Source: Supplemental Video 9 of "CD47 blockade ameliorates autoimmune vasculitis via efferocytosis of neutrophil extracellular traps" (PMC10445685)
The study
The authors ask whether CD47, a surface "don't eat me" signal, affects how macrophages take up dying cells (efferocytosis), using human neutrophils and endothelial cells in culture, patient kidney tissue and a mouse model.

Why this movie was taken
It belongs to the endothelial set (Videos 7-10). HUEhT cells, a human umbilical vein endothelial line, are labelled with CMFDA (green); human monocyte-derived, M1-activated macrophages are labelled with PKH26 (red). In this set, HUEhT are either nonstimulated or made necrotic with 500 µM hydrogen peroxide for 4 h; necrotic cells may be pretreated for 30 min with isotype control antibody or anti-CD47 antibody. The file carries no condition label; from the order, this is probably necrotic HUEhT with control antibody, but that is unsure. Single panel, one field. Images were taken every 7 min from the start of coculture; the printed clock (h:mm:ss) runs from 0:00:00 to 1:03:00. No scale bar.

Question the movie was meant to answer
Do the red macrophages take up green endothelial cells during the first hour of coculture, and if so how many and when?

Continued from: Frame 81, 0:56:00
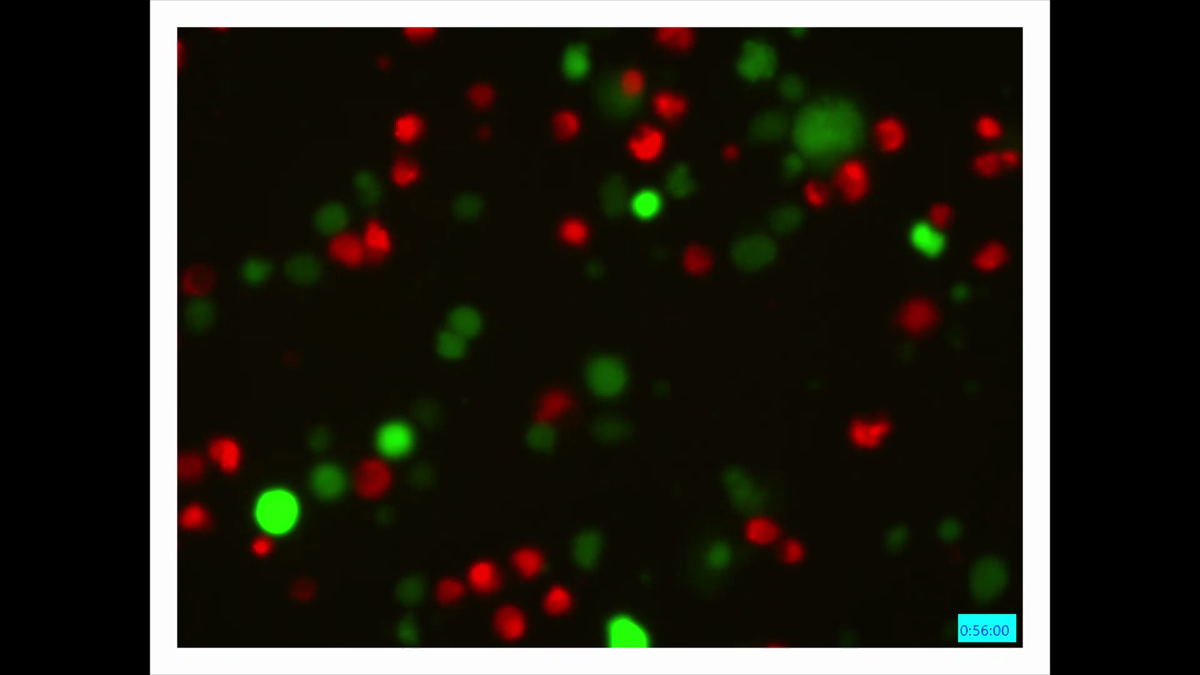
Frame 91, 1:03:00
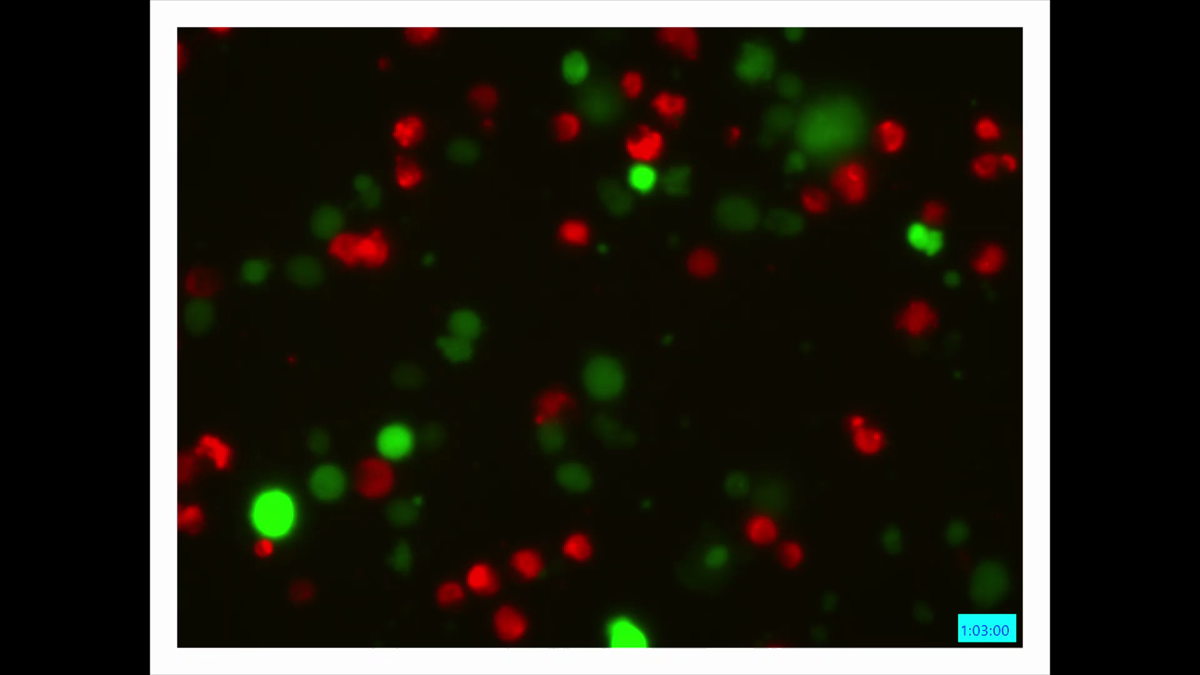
The macrophages end the hour without taking up a whole endothelial cell, so I count zero whole cells and one possible fragment. That fragment's CMFDA, seen within a macrophage near the top from 0:42 to 0:56, is now at the cell's lower edge, so a surface-bound piece is at least as likely as an internalised one. Low in the field, another fragment still presses against its macrophage.

The small PKH26-bearing cell remains by the cleft of the bilobed HUEhT, but the pair has scarcely moved, so this weakly tests tethering. The lobes are more distinct and unwrapped. The small PKH26-bearing body now touches or overlaps the rim of the brightest HUEhT.

A bright round HUEhT has just reached a notched macrophage near the top. The notch faces away, so this is contact, not a cup. Near the bottom, a macrophage and a dim HUEhT probably moved up together, the macrophage taking the HUEhT's former place, which again fits drift. The multilobed macrophage is compact with a side knob again. Small CMFDA fragments look sharper, as does fixed debris, so focus contributes.

Intact CD47 could be restraining engulfment, but drift, brief contacts, large targets or slow uptake explain this equally well. Only the companion conditions can separate these, and events between images could be missed.

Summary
Macrophages clear dying cells by touching them, reading "eat me" cues and wrapping actin-driven membrane around them; CD47, through SIRPα, is known to restrain this. Here the hour passed in contact without visible engulfment of a whole cell. At 0:00 most macrophages were compact and separate from the HUEhT. They then stayed anchored: between images about 4% of macrophages but 40% of HUEhT shifted by more than a quarter of a HUEhT width, in ways that fit passive drift, and this slowed after 0:49. Several early contacts broke. One macrophage carried a bright PKH26-bearing knob that moved around it from 0:07 to 1:03, suggesting rotation, ruffling or an attached fragment. One HUEhT lost about 45% of its CMFDA between 0:21 and 0:28 with no macrophage touching it, then drifted away by 0:42. Later associations lasted longer: a small PKH26-bearing body beside the brightest HUEhT (0:35–1:03), a small PKH26-bearing cell with a bilobed HUEhT (0:42–1:03), and CMFDA-bearing fragments with two macrophages. None developed a clear cup.

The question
I saw no convincing uptake of a whole endothelial cell between 0:00 and 1:03, so that count is zero and has no uptake time. Whole-macrophage overlap with CMFDA was reversible: the small macrophage near the top overlapped a blurred HUEhT at 0:28 and was separate at 1:03. One fragment is a possible exception: it lay beside a macrophage from 0:07, appeared inside its outline at 0:42, 0:49 and 0:56, and was at its edge at 1:03. Surface binding is at least as likely as internalisation. In another endothelial movie of the set (Video 10), one macrophage stays spread over a bright HUEhT from 0:28 to 1:03; no such sustained engagement appears here, but one cell cannot establish a difference between conditions. Without a confirmed condition label, this movie cannot show that CD47 prevented uptake; drift, poor tethering, large targets or slow uptake could give the same result.

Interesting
1. Endothelial fragments may be easier targets than whole cells. The fragment near the top stayed with one macrophage and entered its outline, and another stayed beside a macrophage from 0:21 to 1:03, while whole HUEhT are at least as wide as most macrophages. In fibroblasts, large necrotic cells are reported to be taken up piece by piece (PMC6396166). Moderately sure of association, unsure of uptake. Test: confocal z-stacks with a pH-sensitive target label and actin inhibition, comparing control and anti-CD47 antibody.

2. One HUEhT dimmed abruptly by 0:28 while keeping a sharp outline, suggesting lysis without phagocyte contact. HUEhT that stayed in place also faded, to about half over the hour, but steadily; companion movies show similar or faster fading, so bleaching or general dye loss is likely there. Fairly sure of the abrupt loss, less sure of its cause. Test: add a membrane-impermeant DNA dye and track HUEhT with and without macrophages.

3. Small CMFDA-bearing bodies roughly doubled between 0:14 and 1:03, two times when fixed debris was similarly sharp, so focus alone may not explain them. HUEhT may be shedding fragments, or drift may bring them in. Low confidence, as the numbers are small. Test: count fragments in z-stacks of HUEhT alone.

